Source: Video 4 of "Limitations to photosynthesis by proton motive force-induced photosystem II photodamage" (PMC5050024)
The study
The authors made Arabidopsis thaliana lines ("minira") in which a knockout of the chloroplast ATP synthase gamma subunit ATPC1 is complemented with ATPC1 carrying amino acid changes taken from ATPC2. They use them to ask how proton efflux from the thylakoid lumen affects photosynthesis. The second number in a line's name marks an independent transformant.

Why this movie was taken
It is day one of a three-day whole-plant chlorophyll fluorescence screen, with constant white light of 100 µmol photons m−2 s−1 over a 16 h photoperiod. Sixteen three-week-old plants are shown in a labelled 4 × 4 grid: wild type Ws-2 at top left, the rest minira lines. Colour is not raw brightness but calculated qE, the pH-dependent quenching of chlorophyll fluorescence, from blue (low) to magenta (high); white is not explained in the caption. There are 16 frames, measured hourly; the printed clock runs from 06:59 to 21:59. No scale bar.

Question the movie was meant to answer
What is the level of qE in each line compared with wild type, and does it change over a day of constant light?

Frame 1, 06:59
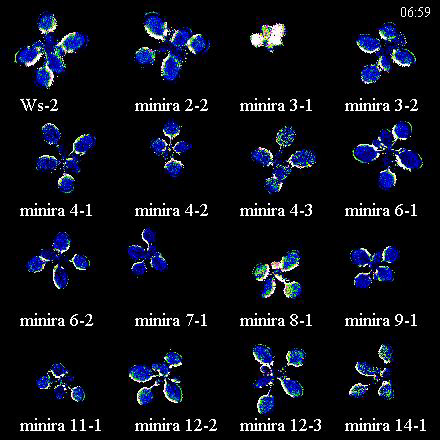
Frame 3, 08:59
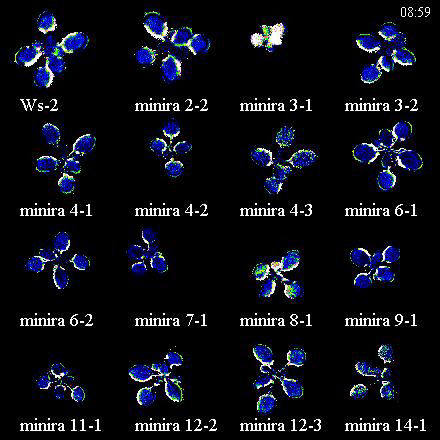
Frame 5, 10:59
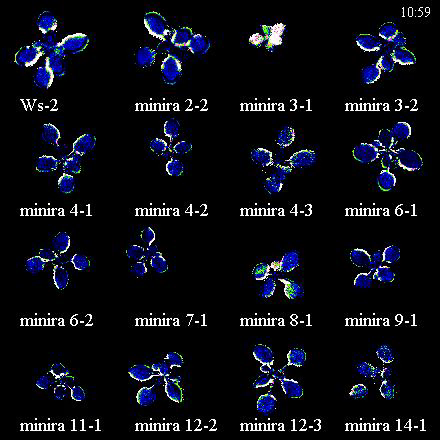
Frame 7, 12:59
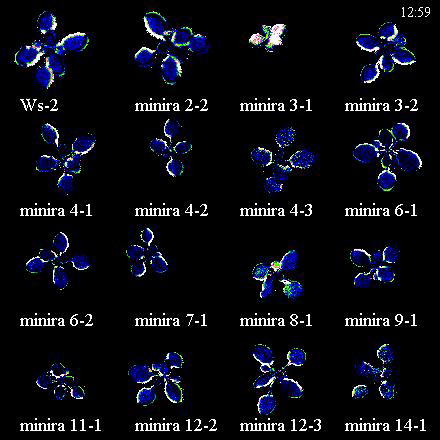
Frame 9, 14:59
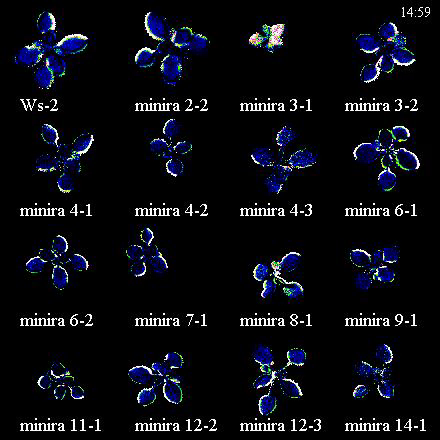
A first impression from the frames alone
Two transformants of the same substitution set sit at opposite ends of the qE scale. Frames: 3-1 is tiny and mostly white all day, while 3-2 is large with low blade qE at every time point. Both should carry the same ATPC1 changes, so the substitution alone does not set the phenotype. Established: strong loss of chloroplast ATP synthase raises proton motive force and triggers quenching early. Inference: 3-1 may make too little functional synthase through weak expression, silencing or an insertion effect, which would make it a dosage case rather than an altered-regulation case.

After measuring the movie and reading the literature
Same mutation, two very different sister plants
Two plant lines carrying the same single change in an ATP-making enzyme differ strongly, one stunted and highly quenched and the other like wild type; the paper already plots this, and its one protein blot gives no support to the idea that the sick line simply makes too little enzyme.

First, what could not be tested: no gamma-subunit blot, assembled-complex measurement, insertion map or third I198S line was found in the material I opened. The cause of the difference is therefore open.

Chloroplast ATP synthase lets protons out of the thylakoid lumen. When exit is slow, proton motive force rises and plants dissipate light as qE. The movie shows two transformants of one changed gamma subunit, I198S, one plant each.

The contrast is real. In 16 of 16 frames 3-1 shows more saturated qE colour than 3-2, at four edge-trimming depths, and is the extreme plant of all 16. Average interior blue (low qE) is 11% in 3-1 and 78% in both 3-2 and wild type. Two parts of the wording fail. White exceeds half of the 3-1 interior in only 5 of 16 frames, and 3-2 is wild-type-like, not at the low end. Five of five other sibling pairs differ little, so the large gap occurs in 1 of 4 mutation sets. All five other movies agree, with one reversed frame in 30 on qE day 2, but they show apparently the same plants. The effect depends on light: in the strongest day-three light mean qE of 3-1 is below wild type.

The source paper already plots this. Means of at least three plants show 3-1 at about twice wild-type qE and 3-2 on the wild-type curve. Proton conductivity is about 20 per second in 3-1, 68 in 3-2 and 61 in wild type, with pmf highest among these in 3-1 (by eye). The authors used several events because conductivity reflects both intrinsic activity and expression or stability.

So the first reader is right that I198S alone does not set the phenotype in these two lines. The proposed cause, too little synthase, is not supported: on the only blot, beta is darker in 3-1 than 3-2, the authors focused on lines with near-wild-type content, and elsewhere a loss above 75% cost only 25-40% of activity. But the blot is single, saturated and reports beta, so a gamma-limited or misassembled pool remains possible, as do background effects given halved chlorophyll.

What remains unsaid in the passages I read is that amount and conductivity run opposite ways in this pair. That is one pair and one blot, and sets 4 and 6 do not repeat it. Uncoupling of amount from activity is known from cfq, and a P194M line is reported as low-activity although line 2-2 is the fastest. An ordinary transformant difference, already plotted, cause untested.

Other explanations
1) Too little functional synthase from weak expression or silencing (first reader's view; about 25%). For: 35S transgene, independent events; the authors allow expression or stability to contribute. Against: beta is not low in 3-1; in cgl160 more than 75% loss of complex cost only 25-40% of activity. A gamma-limited assembly defect with excess beta would rescue it and is untested. 
2) Insertion or background effect independent of I198S (about 12%). For: only 1 of the 2 displayed I198S lines is affected; chlorophyll 8.24 vs 16.55 ug/cm2 in Ws-2 and 13.04 in 3-2; starting Fv/Fm 0.60. Against: primary defect is in proton efflux, though low gH+ could be secondary. 
3) Wrong transgene or residual wild-type ATPC1 in 3-2 (about 5%). For: heterozygous dpa1 was transformed and 3-2 is wild-type-like. Against: lines selfed to homozygosity and the mutation sequenced. 
4) Edge, display or small-plant artefact (under 3%). Against: holds at 4 of 4 erosion depths; other small plants (11-1, 7-1) are blue; line means agree.

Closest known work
Nearest: PMC5050024 (opened; the source) plots both lines for every measure and gives the general reason siblings may differ. Left as new: only the explicit comparison that in the I198S pair the beta band and gH+ run opposite. PMC5522872 (opened): a P194M line called 'minira-2' has LOW activity, while the source's P194M line 2-2 has the highest gH+; possibly another event, since the name is not specific; a similar line-to-line discordance at another residue. PMC5413553 (opened): cfq (E244K) has equal or higher gH+ with about 50% protein; amount and activity uncoupled, but between genotypes. PMC4383579 (opened): cgl160, more than 75% loss of complex, 25-40% loss of activity. Six searches gave no separate paper on I198S siblings; PMC only.

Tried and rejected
Edge rims as the cause (16/16 frames at four erosion depths). Repeated frames (none). Single odd plant (n>=3 means). A general sibling effect (5 of 5 other pairs differ little). White fraction as a universal measure (only 9 of 16 in qI day 1, so blue fraction was used; blue fraction is not informative for PhiII, where hue was used). Blot densitometry (figure files not in the sandbox; judged by eye). Low-dosage explanation: not excluded, but unsupported by the beta blot.

